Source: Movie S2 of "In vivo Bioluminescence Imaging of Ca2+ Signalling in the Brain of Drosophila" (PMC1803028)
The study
The authors express GFP-aequorin, a calcium reporter that emits light when it binds Ca2+ (after loading with coelenterazine), in chosen neurons of Drosophila. They record the exposed brain of living, mounted flies with a photon-counting detector, without excitation light.

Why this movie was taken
It tests the method on a deep structure. The P[GAL4] C232 line drives the reporter in a subset of ring-neurons of the ellipsoid-body, part of the central complex. In the paper's frontal fluorescence view, their ring-shaped arborisation lies in the centre of the brain, and their cell bodies lie frontally, medially and laterally to it; a few other neurons ventral to it are also labelled. The brain is exposed to 70 mM KCl, which depolarises neurons. Single panel, 20x objective. Dots are detected photons in pseudocolour (0-5 photons/pixel); scattered dots can be background. Each frame sums 60 s of light and is shifted by 10 s from the previous one, so neighbouring frames overlap; some file frames are duplicates. Playback is 60 times faster than real time. No clock, scale bar or structure labels are visible in the supplied frames, and the moment of KCl application is not marked.

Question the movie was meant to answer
Does light emission change during KCl treatment, and if so, where and when?

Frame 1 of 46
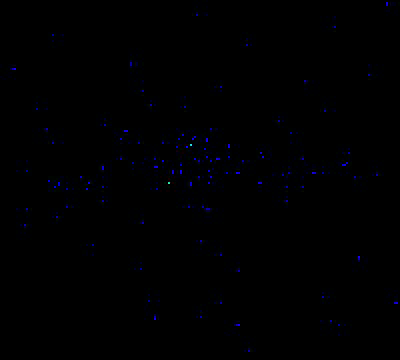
The C232 ring neurons of the ellipsoid body appear to be near rest, with low cytosolic Ca2+. Over a full minute of collected light they give almost only single photons, concentrated mid-brain where their ring-shaped arbor should lie, at roughly ten times the density of the surroundings; only two spots register more. Sparser groups to either side are still four to five times denser than the scattered background, so some of that light probably comes from lateral labelled tissue, such as the cell bodies.

Each ring neuron has a cell body in the frontal brain and sends a neurite to the ellipsoid body, where its branches form part of the ring; in other work its dendrites lie in the bulb, just lateral to the ring [PMC6278638]. Many ring neurons are GABAergic and carry visual and other signals into the central complex, which serves orientation and locomotor control. At rest, pumps and exchangers keep their Ca2+ low, so the loaded GFP-aequorin emits little; its light rises steeply with Ca2+, and each molecule that fires is spent until recharged with coelenterazine.

Raising external K+ to 70 mM should collapse the K+ gradient, depolarise the neurons and open voltage-gated Ca2+ channels. The experiment asks whether, and in which compartments, Ca2+ then rises. No KCl marker is shown, so this frame is probably a pre-response baseline.

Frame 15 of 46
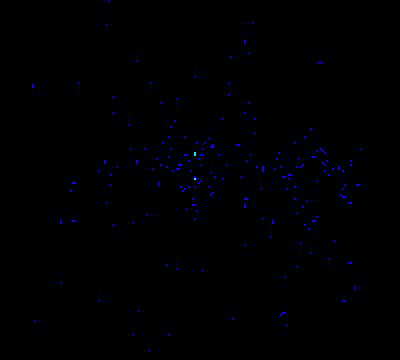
The ring neurons have not mounted a strong Ca2+ response. Their mid-brain light, where the arbor should lie, drifts up from about 36 to about 60 photons per minute by frame 12, then eases to about 50, still mostly as single photons, with a few brighter spots that change position and look like counting chance. A synchronous, K+-driven opening of voltage-gated channels should raise emission far more, so these neurons probably remain near resting Ca2+.

The clearest change is lateral: on one side of the brain, labelled tissue roughly quadruples its light, mainly over frames 8 to 12, and then holds it as a broad, loose group. Its persistence supports the earlier suggestion that lateral light is real signal. The opposite side gains only a brief cluster around frame 9 that thins again, so that rise is not secure.

No KCl marker has appeared, so spontaneous activity or a baseline fluctuation, with modest Ca2+ entry into lateral cell bodies or neurites, explains the one-sided increase best. Each frame sums a minute, so even an abrupt onset would look gradual, and these frames cannot identify the cells.

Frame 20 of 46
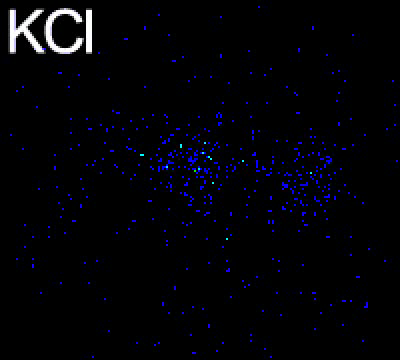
The ring neurons are beginning to respond around the time of KCl. New photons per step, steady at about 30 to 45, roughly double in frame 18, one step before the KCl marker appears at frame 19, and triple again in frame 20. The first weak gain is in the arbor region and in single photons across the field, not in the lateral groups. By frame 20 photons are denser mid-brain, with more multi-photon spots, and gather into a more compact lateral group on the side active earlier; the opposite side gains only looser, diffuse light.

High K+ is probably depolarising these neurons and opening voltage-gated Ca2+ channels in both arbor and lateral compartments, though no ring or individual cell is resolved. The faint rise just before the marker could be spontaneous, or the marker could lag the solution change slightly. Because each frame sums a minute, older baseline light still dilutes the newest emission, so the true rise is steeper than it looks. Scattered or stray light may supply some of the field-wide gain; the local clustering argues against that explaining all of it.

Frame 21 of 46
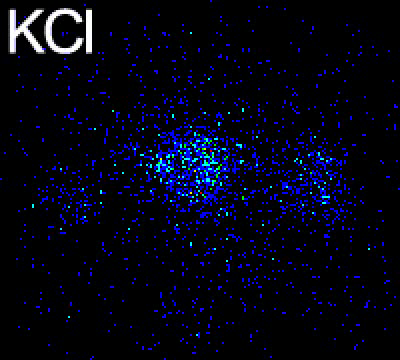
The ring neurons now enter a strong, near-synchronous Ca2+ response. Most of the light in this one-minute sum is new: if the window advanced by one 10 s step, the Ca2+ rise came within about that time, far faster than the earlier drift. This fits K+ depolarising many neurons together and opening voltage-gated Ca2+ channels.

Emission is strongest mid-brain, where the arbor should lie, with many multi-photon spots and a few near the top of the scale; the dense patch is uneven, but no clear ring is resolved. Both lateral groups also brighten, and the previously doubtful side now forms a distinct though weaker cluster, probably cell bodies or nearby neurites. The arbor may dominate because many neurites, and probably Ca2+ channels at their synapses, converge there, although reporter amount and light scatter also shape brightness. Light scattered through tissue probably explains some of the wider rise in single photons.

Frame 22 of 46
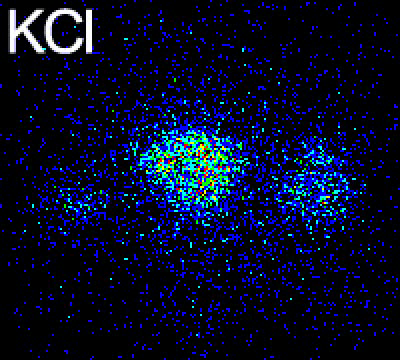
The ring neurons' Ca2+ response is still accelerating. The one-minute sum rises more than it did in the previous interval, so, if the window again moved by 10 s, the newest emission exceeds the earlier burst; a steady rate would have added only a similar amount. Aequorin's steep Ca2+ dependence means that this jump may overstate the rise in Ca2+ itself.

The arbor region dominates, now a nearly continuous mid-brain patch with many spots at the top of the scale, which may hide further local increases. Its unevenness includes a dense flank and small dimmer gaps, but no convincing ring. Both lateral groups strengthen in place, one still weaker, supporting near-synchronous depolarisation of the same labelled compartments rather than a travelling wave.

Sustained voltage-gated Ca2+ entry as K+ penetrates the tissue probably drives this. Ca2+ release from internal stores or synaptic excitation could add to it, but these frames cannot separate them.

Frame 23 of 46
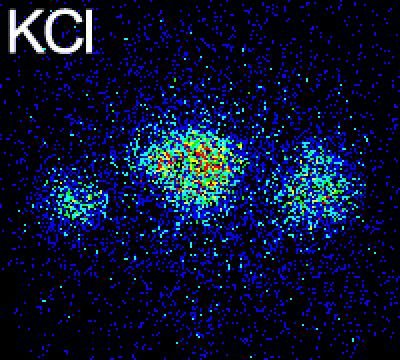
The ring neurons' Ca2+ response now grows fastest in its lateral compartments, while the arbor has passed its peak. Both lateral groups strengthen sharply: the weaker one condenses from a loose scatter into a distinct cluster with multi-photon spots, at about two and a half times its previous sum, and the stronger one becomes dense across its width, with some spots near the top of the scale. The arbor region still gains light, but adds only about half as many new photons as in the previous step, and without spreading much.

The compartments started brightening within about one step of each other, but the lateral sites reach strong emission at least one step later than the arbor.

Thin neurites have a high surface-to-volume ratio and probably dense Ca2+ channels, so they could fill with Ca2+ sooner than larger cell bodies. Uneven K+ penetration could also produce the lag, and lateral light may include ring-neuron dendrites, which other work places in the bulb, lateral to the ellipsoid body [PMC6278638]. The arbor's falling emission could mean slowing Ca2+ entry, Ca2+ clearance or spent aequorin; the display ceiling hides a little of it, but not enough to explain a halving.

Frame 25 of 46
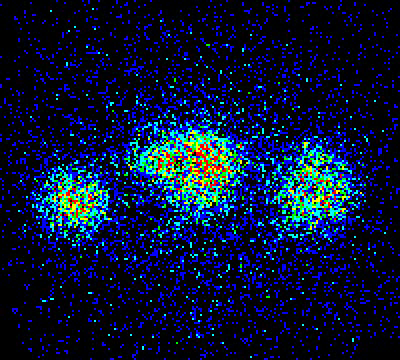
The ring neurons' response has passed its fastest phase in the arbor while the later lateral compartment catches up. The mid-brain pattern is largely unchanged, and its dense flank gains only a few photons. Since the light leaving the sum is still mostly pre-response baseline, this plateau means that the arbor's new emission has fallen to about a tenth of its peak step. Channel inactivation, depolarisation block, Ca2+ extrusion or spent aequorin could each end the burst, and the display ceiling may hide a little remaining light. The fall began with the KCl marker still on, so washout is not needed to explain it.

The stronger lateral group gains mainly in the first step and then slows, whereas the weaker one keeps climbing through both, becoming a compact cluster with many top-of-scale spots. Matching cells on the two sides should have similar channels, so this left-right lag probably reflects uneven K+ access, although cell composition or reporter loading could differ. The KCl marker disappears at frame 25 after six steps, about one minute; whether K+ has left the tissue is not shown.

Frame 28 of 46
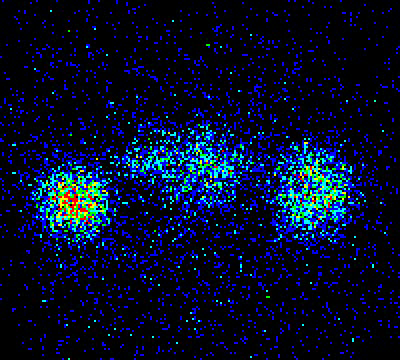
The arbor's Ca2+ burst was brief, and its light is now dropping out of the one-minute sum. The mid-brain signal holds at frame 26, falls moderately at 27 and collapses at 28, to about two-fifths. With 10 s steps, these losses are the gains of frames 21 and 22 leaving the window, so the collapse is not a new event. More than half of the light that remains dates from the frame 23 step, so the arbor's strong emission lasted about 30 s, followed by a fast-fading tail. Ca2+ clearance, channel inactivation or aequorin consumption remain possible causes. Single photons also thin across the field, supporting scattered arbor light as part of the earlier wider rise.

The lateral compartments outlast the arbor: the late one brightens to about frame 27 and then holds, while the other peaks at frame 26 and loses about a quarter by frame 28. Later onset partly explains this, and the late group's gain over several steps also indicates a slower, longer rise. Uneven K+ access or slower Ca2+ handling in cell bodies could produce both.

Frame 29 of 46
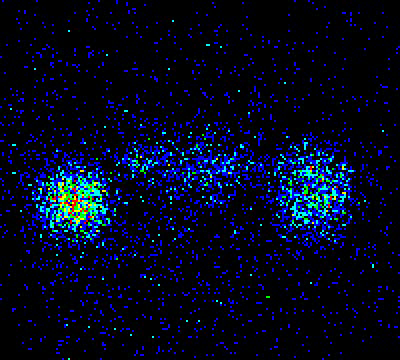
The arbor's Ca2+ burst is now out of the sum, and a fading tail remains. Mid-brain light has halved again to mostly single photons, but is still about five times denser than the surroundings and about ten times the pre-KCl level, so the arbor kept emitting weakly over the last minute. Whether Ca2+ has nearly returned to rest is uncertain, because spent aequorin would also darken it.

The lateral compartments are now fading too, but unequally. The earlier group loses about a third of its light and most of its top-of-scale spots, as expected now that the sharp gain at frame 23 has left the one-minute window, so its strong emission was also a burst of only a few steps. The later group loses less than a fifth and keeps a bright core, because much of its light came after that step.

The earlier lateral group therefore looks like a delayed version of the arbor's burst, so lateral compartments as a class need not handle Ca2+ much more slowly. The left-right difference fits uneven K+ access, although different cell composition or reporter loading could contribute.

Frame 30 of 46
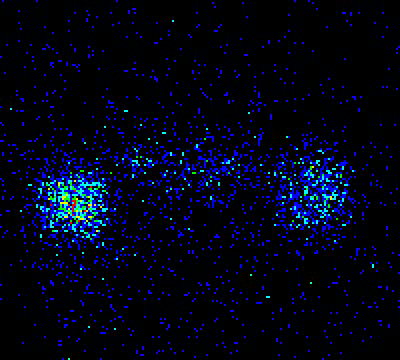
The ring neurons are in the late decay of their response, with no sign of renewed Ca2+ entry. In the lateral group that rose earlier, emission falls by about two-fifths and the top-of-scale spots disappear. The later group loses about a third and keeps a dense, multi-photon core. Light from around frame 24 has just left the sum and was not replaced, so both groups now emit far less per step than they did then. The later group's remaining core fits its delayed, longer rise.

The arbor's light nearly halves, so its light at frame 29 was a decaying tail of the burst. It remains about four times denser than the surroundings and several times above its pre-KCl level, which points to residual Ca2+ emission over the past minute rather than simple resting light.

Pumps and exchangers may be clearing Ca2+ as its entry slows, but spent aequorin would give the same decline. Single photons thin across the field too, consistent with less scattered light from the fading groups.

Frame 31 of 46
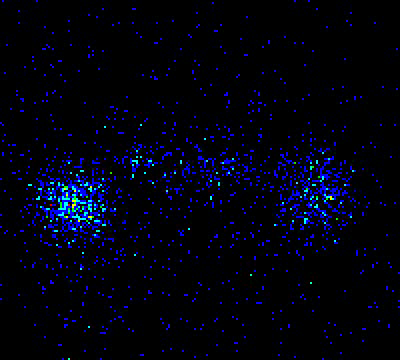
The later lateral group now takes its turn in the steep decline: it loses about two-fifths of its light, its dense core breaks up, most of its brightest spots disappear, and a smaller multi-photon centre remains. This is the expected loss as the step near frame 25, when this group was still emitting close to its maximum, leaves the sum. Its strong emission therefore looks increasingly like another brief Ca2+ burst, delayed and somewhat longer, rather than a sustained plateau.

The earlier lateral group thins to mainly single photons, and the arbor also loses about two-fifths. A small cluster on the arbor's flank, toward the later group, loses only about a quarter. It may belong to dendrites in the bulb or to the neurite tract between ring and cell bodies, where Ca2+ could clear more slowly, but its counts are too low to be sure.

Many spots recur in exactly the same places, as overlapping windows predict, so much of the visible light is retained from earlier steps and current emission is weaker still. Ca2+ clearance and aequorin consumption remain indistinguishable.

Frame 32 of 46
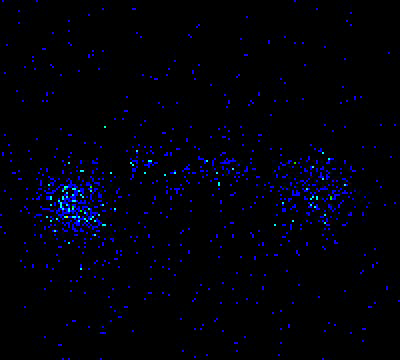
The later lateral group's Ca2+ burst is now mostly over. It loses nearly half its light and its last top-of-scale spots, thinning to single photons with scattered multi-photon spots. The earlier group falls by almost the same proportion, so the two sides now decay in parallel, with the later one still brighter. Light from about frame 26 has just left the sum. The drop means that the later group was still emitting at more than half its peak rate then but has emitted less since, which supports a delayed, longer burst rather than a sustained plateau.

That group's decline follows the disappearance of the KCl marker at frame 25, so falling K+ and repolarisation could have helped end it, if the marker tracks exposure. The arbor and the earlier lateral group faded before then, so washout is not needed to explain their decline; channel inactivation, Ca2+ clearance or spent aequorin remain possible.

The arbor also loses about two-fifths and its flank cluster about a third. Most surviving spots repeat earlier positions, with no sign of a second response.

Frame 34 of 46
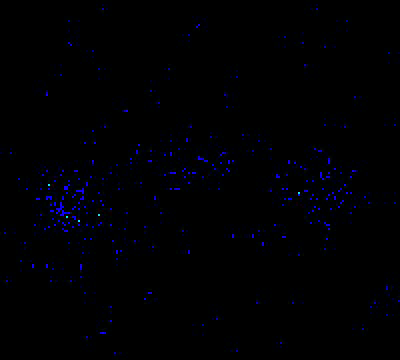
The ring neurons' response is now almost completely over on both sides, with only weak residual emission. The later lateral group loses roughly half its light in each step, leaving a loose cluster of mainly single photons, and the earlier group thins to a similar sparse level. Light from about frames 27 and 28 has left the sum, so the later group's burst had a tail extending to about then, with much weaker emission since. Both groups still emit above their level just before KCl, the later one clearly so.

The flank cluster also breaks up by frame 34. It fades alongside both lateral groups, so its decay does not tie it to the later one in particular. The arbor keeps thinning, by about two-fifths in the first step and a third in the second, and has now reached or dropped below its pre-KCl level.

The whole sum now postdates the marker's disappearance, so repolarisation is plausible. Low light alone cannot separate restored low Ca2+ from spent aequorin.

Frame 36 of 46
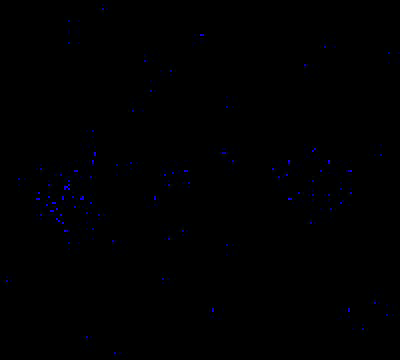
The ring neurons' residual emission is fading further, and the arbor is now almost dark. Its mid-brain scatter thins by about half at frame 35 and by frame 36 is a handful of single photons, mostly toward the later lateral group. Light from about frames 29 and 30 has left the sum with little to replace it.

Both lateral groups also thin to single photons but stay denser than their surroundings. The later one still gives several times its pre-KCl light, so weak emission probably continues there; the earlier one has dropped to about half of its level just before KCl.

The arbor is clearly dimmer than before KCl, with about 7 photons per minute against 35 to 60. That favours aequorin spent by its strong burst over full recovery alone, although reduced activity after depolarisation could contribute.

Isolated photons elsewhere fall by about two-thirds, consistent with less scattered tissue light, but their low counts make small local differences unreliable.

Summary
C232 ring neurons keep cytosolic Ca2+ low at rest. High external K+ should depolarise them and open voltage-gated Ca2+ channels, and GFP-aequorin then emits light, with each molecule spent as it fires. Each photon stays in the sum for exactly six frames, which confirms a 10 s step, so the light added in each step can be recovered.

Before KCl, the neurons emitted sparse photons, mainly mid-brain where their arbor should lie; the arbor drifted up modestly and one lateral group roughly quadrupled. New light began to rise weakly at frame 18, the KCl marker appeared at frame 19 (about 180 s) and stayed for about one minute, and the arbor surged at frames 21-22 (200-210 s). New emission peaked at frame 22 in the arbor, frame 23 in the first lateral group and frames 24-25 (230-240 s) in the other. The arbor's strong emission lasted about 30 s, and its light left the one-minute sum at frames 27-29. The later lateral group's sum was brightest around frames 27-28 and faded over frames 29-34. By frame 36 (about 350 s) the arbor was nearly dark, and only the later lateral group kept weak light, to about frame 42. The decline could reflect Ca2+ clearance, channel inactivation, repolarisation or spent aequorin.

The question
Yes: the neurons' light emission rises strongly but transiently during KCl. Frame 1 shows the sparse baseline, frame 21 the early arbor-dominated response, frame 28 the lateral groups outlasting the arbor, and frames 31 and 36 the decay. The order of peak emission is arbor first, then the lateral group on one side, then the other, about 10 s apart or slightly more.

The movie answers "whether" clearly and "when" to about one 10 s step, relative to the marker rather than to measured K+ at the cells. It answers "where" only partly: regions separate, but no ring or single cell is resolved. Fluorescence in the study's ellipsoid-body recording of spontaneous activity (Movie S3) shows a central arbor, small intermediate spots and far lateral clusters, which fits arbor, bulbs and cell bodies. In that recording the arbor also brightened strongly without any marked stimulus, but for minutes and without distinct lateral groups. The brief response including lateral groups therefore fits KCl, but without a vehicle control or repeat here, this one recording cannot prove that K+ is the cause.

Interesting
1. The two lateral groups respond out of step, by one to two steps at peak. K+ probably reached one side later, although cell composition or reporter loading could differ. The lag is clear; its cause is uncertain. Reversing the perfusion direction, with a dye to track its arrival, would test this.

2. The arbor gives about 7 photons per minute at frame 36 against 35 to 60 before KCl, and does not recover, while the later lateral group still emits above its baseline. The arbor's aequorin may be largely spent, or its activity suppressed. The dimming is clear; my confidence in spent aequorin is moderate. Permeabilising the tissue in high Ca2+ would measure the remaining aequorin; a fluorescent Ca2+ indicator would show Ca2+ without reporter consumption.

3. The lateral group that brightened before the KCl marker was also the earlier lateral responder. Those cells may be spontaneously active or closer to threshold, or simply better loaded or exposed. This is one coincidence, so confidence is low. Longer baselines across many flies, with tetrodotoxin to block spikes, would test it.

